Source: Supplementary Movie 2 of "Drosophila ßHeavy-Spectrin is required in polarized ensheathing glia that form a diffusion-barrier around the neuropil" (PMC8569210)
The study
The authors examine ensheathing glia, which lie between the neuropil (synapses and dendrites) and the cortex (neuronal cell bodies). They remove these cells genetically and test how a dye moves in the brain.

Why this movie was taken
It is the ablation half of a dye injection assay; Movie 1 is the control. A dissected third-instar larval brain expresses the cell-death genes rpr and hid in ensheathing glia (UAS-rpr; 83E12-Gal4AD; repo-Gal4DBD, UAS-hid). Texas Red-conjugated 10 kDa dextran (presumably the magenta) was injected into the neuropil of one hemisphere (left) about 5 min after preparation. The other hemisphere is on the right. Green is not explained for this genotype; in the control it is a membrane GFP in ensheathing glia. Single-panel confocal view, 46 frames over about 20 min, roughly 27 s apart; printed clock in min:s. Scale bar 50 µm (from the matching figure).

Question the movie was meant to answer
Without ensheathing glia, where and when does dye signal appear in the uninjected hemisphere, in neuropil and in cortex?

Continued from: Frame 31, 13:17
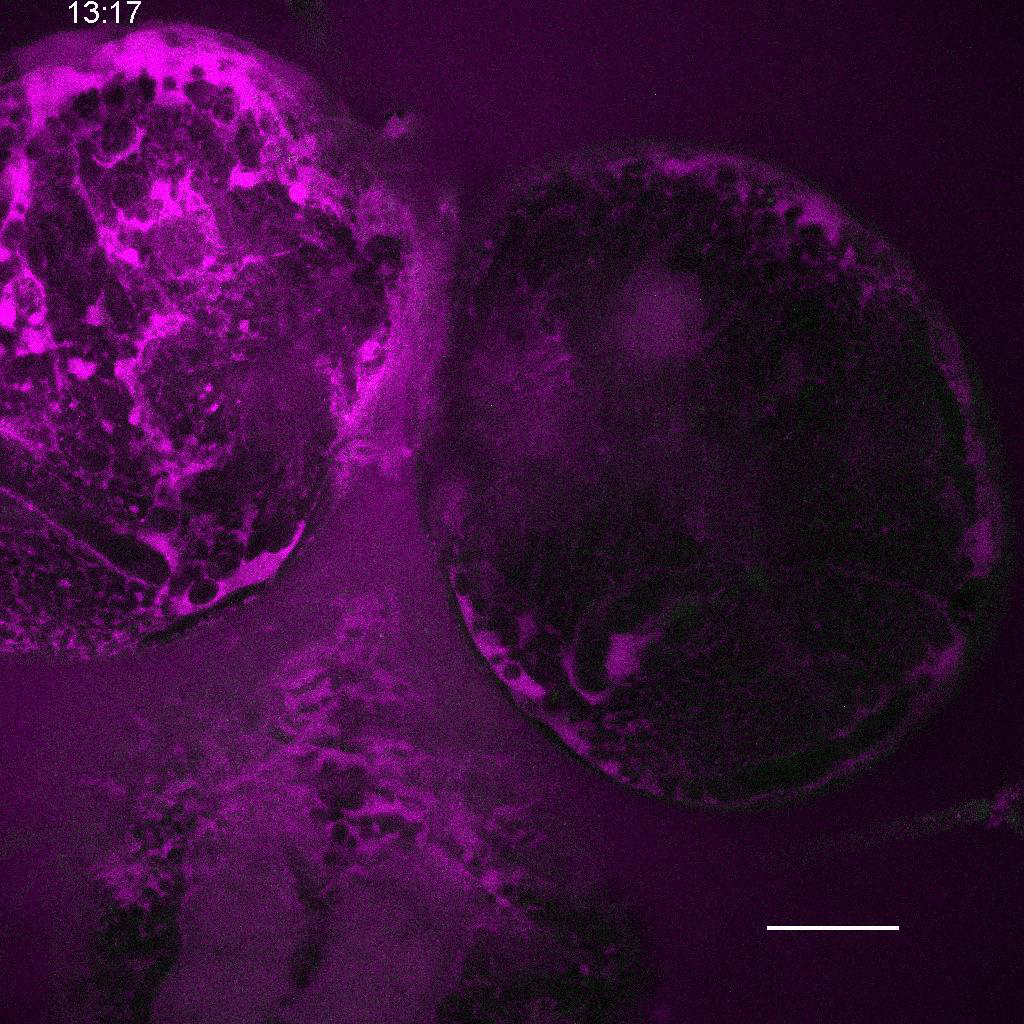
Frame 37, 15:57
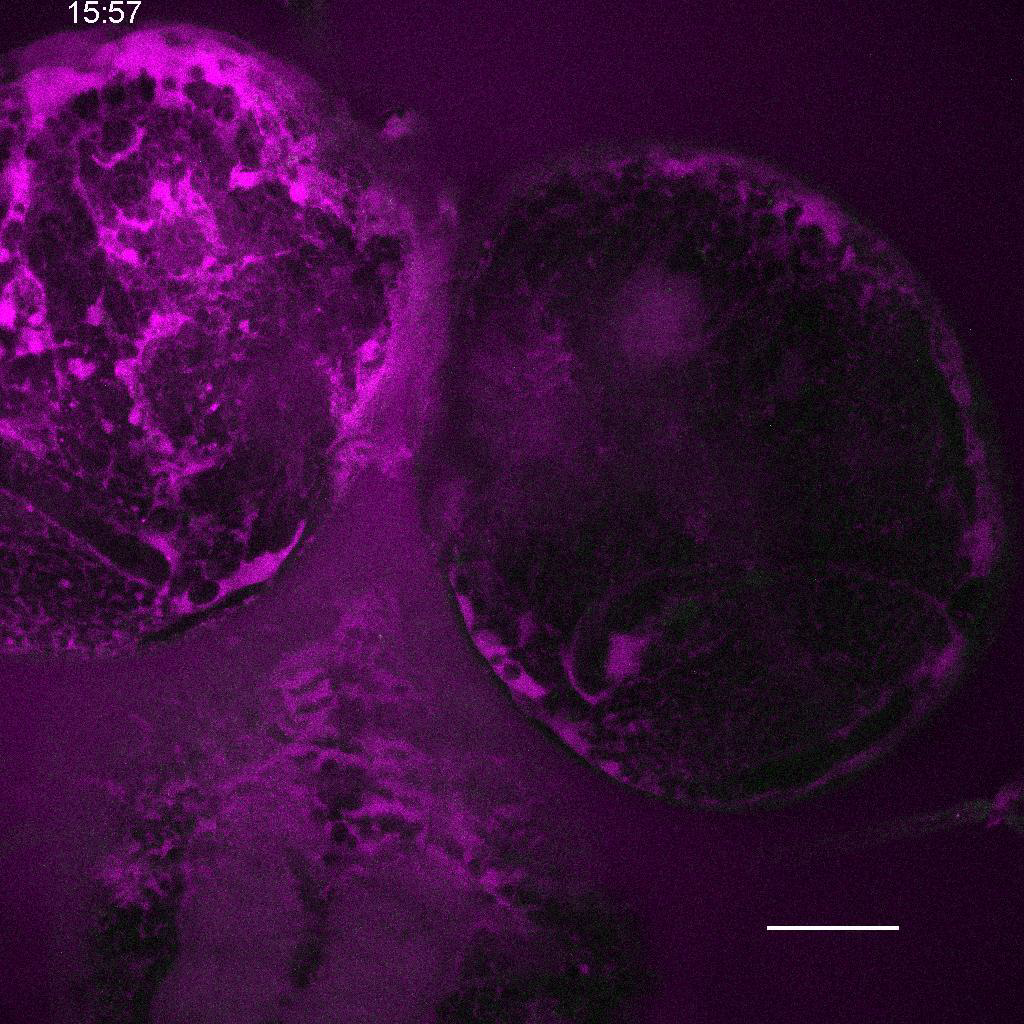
The dextran distribution remains on its slow plateau, with no new compartment filling. In the uninjected hemisphere, the upper cortical network, medial gaps, deep patch and thin arc persist at nearly the same strength, and the lateral rim is at most slightly brighter. The probable neuropil domains have dropped by about 2-4%.

The injected lobe loses roughly 7-8% of its signal, almost evenly from its dim tissue and most of the bright spaces between its cells. Bleaching alone should dim both hemispheres by a similar proportion, so the greater loss here fits dye leaving the injected lobe, although low-level resupply could mask bleaching in its partner.

Cortical signal that persists while neuropil begins to decline could mean continued supply or dye held in poorly drained gaps. The firmer conclusion is that tracer, once between cortical cell bodies, is not rapidly cleared.

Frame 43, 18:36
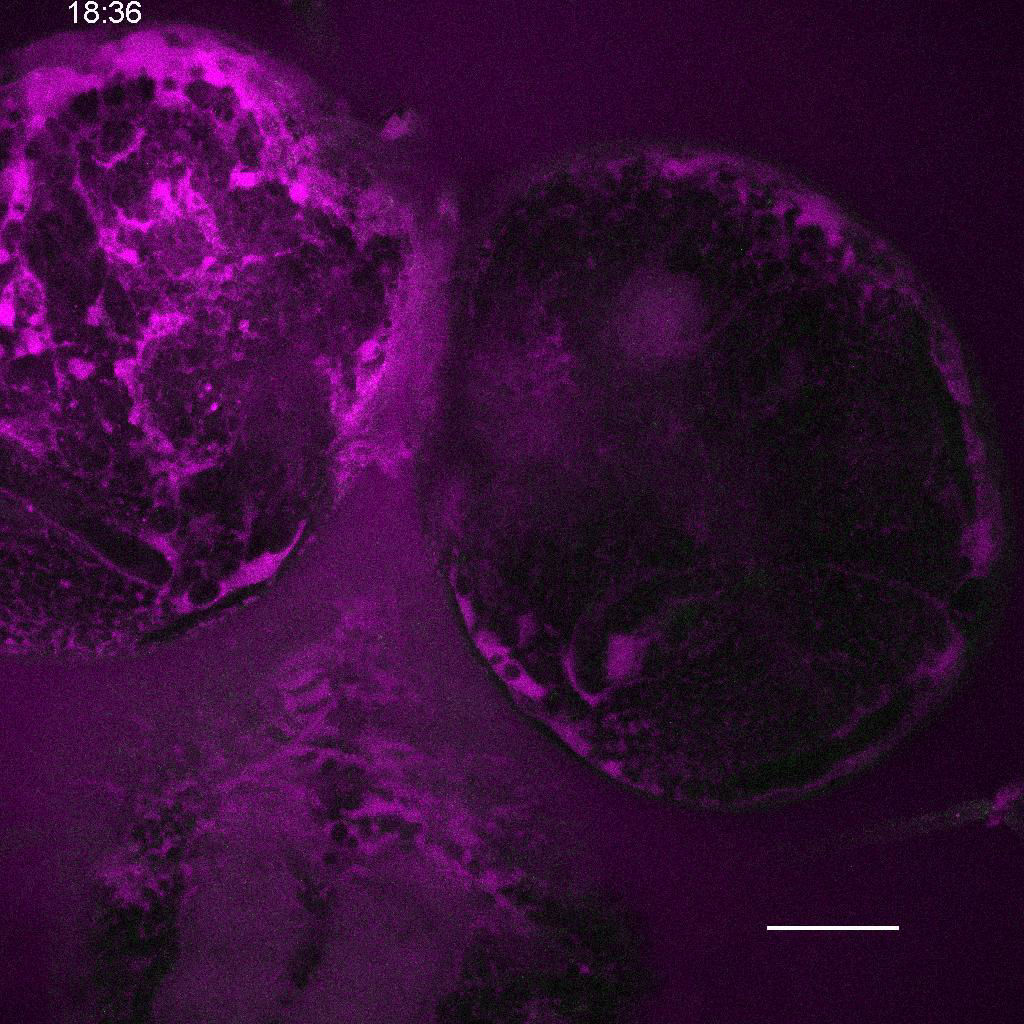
The dextran distribution stays on its plateau: no new compartment of the uninjected hemisphere fills, and its cortical gaps and thin arc keep nearly the same strength. The injected lobe and the probable neuropil domains now dim together by about 4-6%, which bleaching could explain, while the upper cortex is flat and the lateral rim slightly brighter. Any remaining transfer is therefore too small to separate from loss.

Tissue inside the arc has also levelled off, as a dim mesh between cells at roughly one third of the signal in the rounded neuropil domain. The matching tissue in the injected lobe has the same kind of mesh, only brighter. Lower supply with narrow spaces can therefore account for its dimness without a separate glial barrier.

Dye thus reached both probable neuropil and cortex in the uninjected hemisphere, but not at the same pace. Neuropil reached 90% of its peak by about 4-7 min, the medial gaps by about 7, the upper cortex by about 10 and the lateral rim by about 13. This fits tracer passing outward from neuropil, but the crossing was not seen. The control movie shows a similar order and cortical dye too, so this pattern alone does not demonstrate a missing barrier.

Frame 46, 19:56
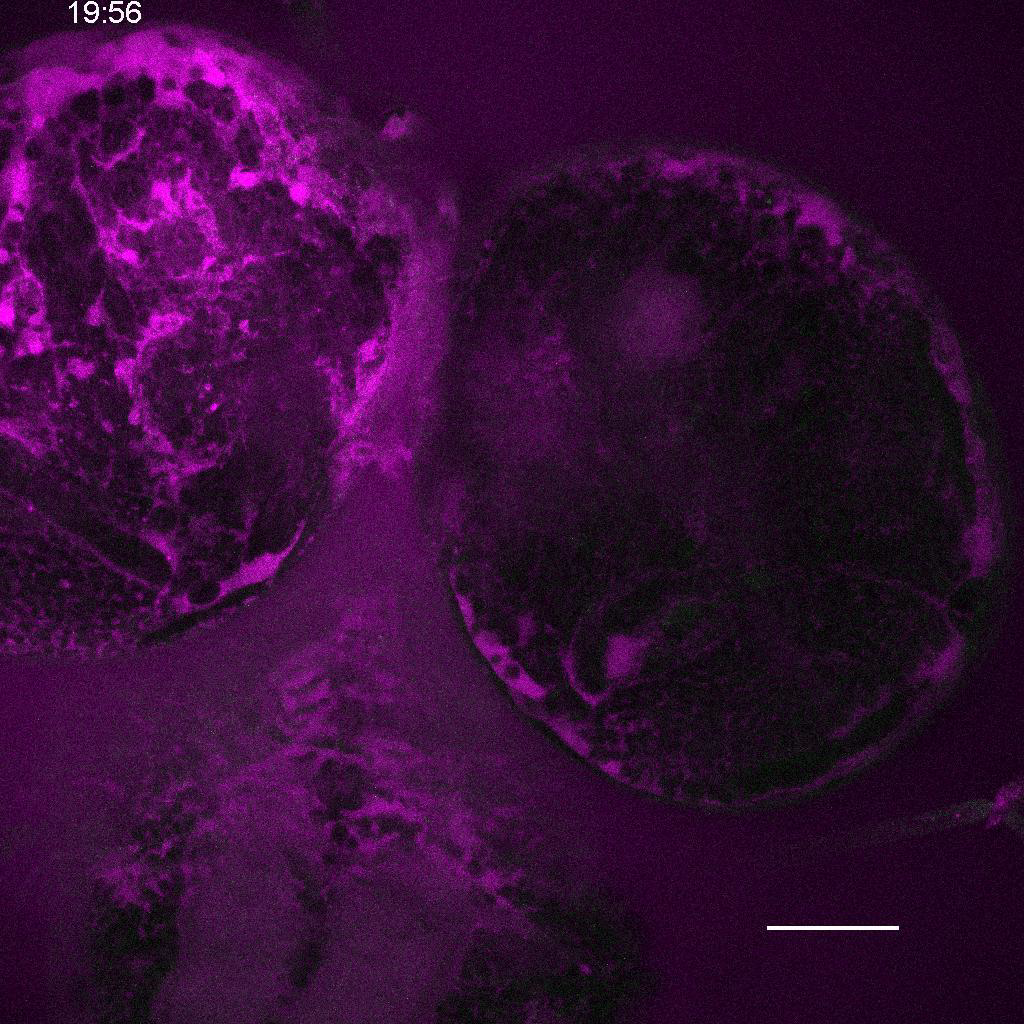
The dextran distribution does not visibly change over these last 80 s: the uninjected hemisphere keeps its cortical gaps, thin arc and probable neuropil domains, and cell bodies still exclude the dye. The injected lobe is nearly steady too, dimming by only a few percent. A steady pattern need not mean that transfer has stopped, since slow entry could be matched by loss.

The nerve cord adds a caution. Its dye-filled neuropil domains still lie beside dim lateral cortex, although cells near its midline and anterior flanks are outlined. Lateral cortex carries about 40% of the neuropil signal, and the control nerve cord ends with a similar proportion at lower dye levels, so no extra cortical access is evident here. Incomplete ablation or remaining cortex glia could explain this. Compensatory growth of astrocyte-like glia, reported after ensheathing-glia ablation [PMC8891220], is another possibility. Losing ensheathing glia, if complete, therefore does not by itself make all cortex equally accessible on this timescale.

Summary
Dextran that cannot readily cross membranes spread through extracellular space from the injected hemisphere, showing which compartments are connected. At 00:00 it saturated much of that lobe, while the other was dark apart from a faint medial haze. The haze grew and became patchy by 00:26, and by 01:19 a smooth rounded domain, probably neuropil, was also filling. By 02:39 dye lay in gaps around dark cell bodies at the medial rim and in spaces flanking a probable neuroepithelial band. By 05:19 it formed a network several cells deep in the upper cortex, and a thin arc around probable optic-lobe tissue had appeared; both strengthened by 07:58. After about 10:38 neuropil levelled off and then dimmed slightly, while the lateral rim kept gaining until near the end.

The injected lobe lost much signal to spread, bath leakage and possibly bleaching, but stayed brighter than its partner, so narrow connections probably limited transfer. Cell bodies still excluded dye at 19:56, so most membranes remained intact. Ensheathing glia would normally lie between neuropil and cortex; their loss was not directly visible, since the listed genotype has no GFP reporter.

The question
Dye appeared in both compartments of the uninjected hemisphere. Probable neuropil signal began as medial haze by 00:00-00:26 and included the rounded domain by 01:19. Cortical signal was suggestive at 01:19, convincing medially by 02:39 and extensive in the upper cortex by 05:19. Half of the eventual rise took about 1-3 min in neuropil, 2 min in the medial gaps, 4-5 min in the upper cortex and 6-7 min at the lateral rim. Both compartments retained dye to 19:56.

The movie shows dye among cell bodies but only partly answers why. Neuropil is inferred from texture, lateral-rim signal may be perineurial, and dye was not seen crossing. In the control movie neuropil bounded by labelled glia also fills first, and dye reaches the cortical rim and the gaps between cells over similar minutes. Sampled inner cortex reaches about a quarter to two fifths of rounded-neuropil signal in both brains. The planes and injections differ, so this pair cannot exclude a barrier effect, but cortical dye alone does not demonstrate one. A later review says the published injection experiments established an internal ensheathing-glia barrier [PMC8891220]; that conclusion needs the quantified comparison across brains.

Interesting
1. Tissue inside the arc fills slowly to a dim mesh, reaching about one third of the rounded-neuropil signal, while two smooth bands, probably neuroepithelium, stay darker than their dye-lined faces. Tightly packed progenitors may leave very narrow spaces, or glia may restrict entry. Confidence in the pattern is high, in the tissue identity moderate and in the cause low. Label glia and neuroepithelium, then vary dextran size and dose.

2. Nerve-cord neuropil fills by 02:39, yet lateral cortex stays at about 40% of it to 19:56, much as in the control. Ablation may be incomplete there, cortex glia may form another barrier, or astrocyte-like glia may compensate, since they grow after ensheathing-glia ablation [PMC8891220]. The pattern is clear; its cause is uncertain. Map surviving ensheathing glia and ablate cortex glia as well.

3. Peripheral pools outshine the adjacent bath and probable neuropil, and stay bright while neuropil dims. The control has such pools too, so glial loss is not needed to explain them. They could be wide, poorly drained spaces, or dye could bind there. Confidence is moderate for retention, low for cause. Measure the spaces by electron microscopy and compare recovery after photobleaching in both genotypes.

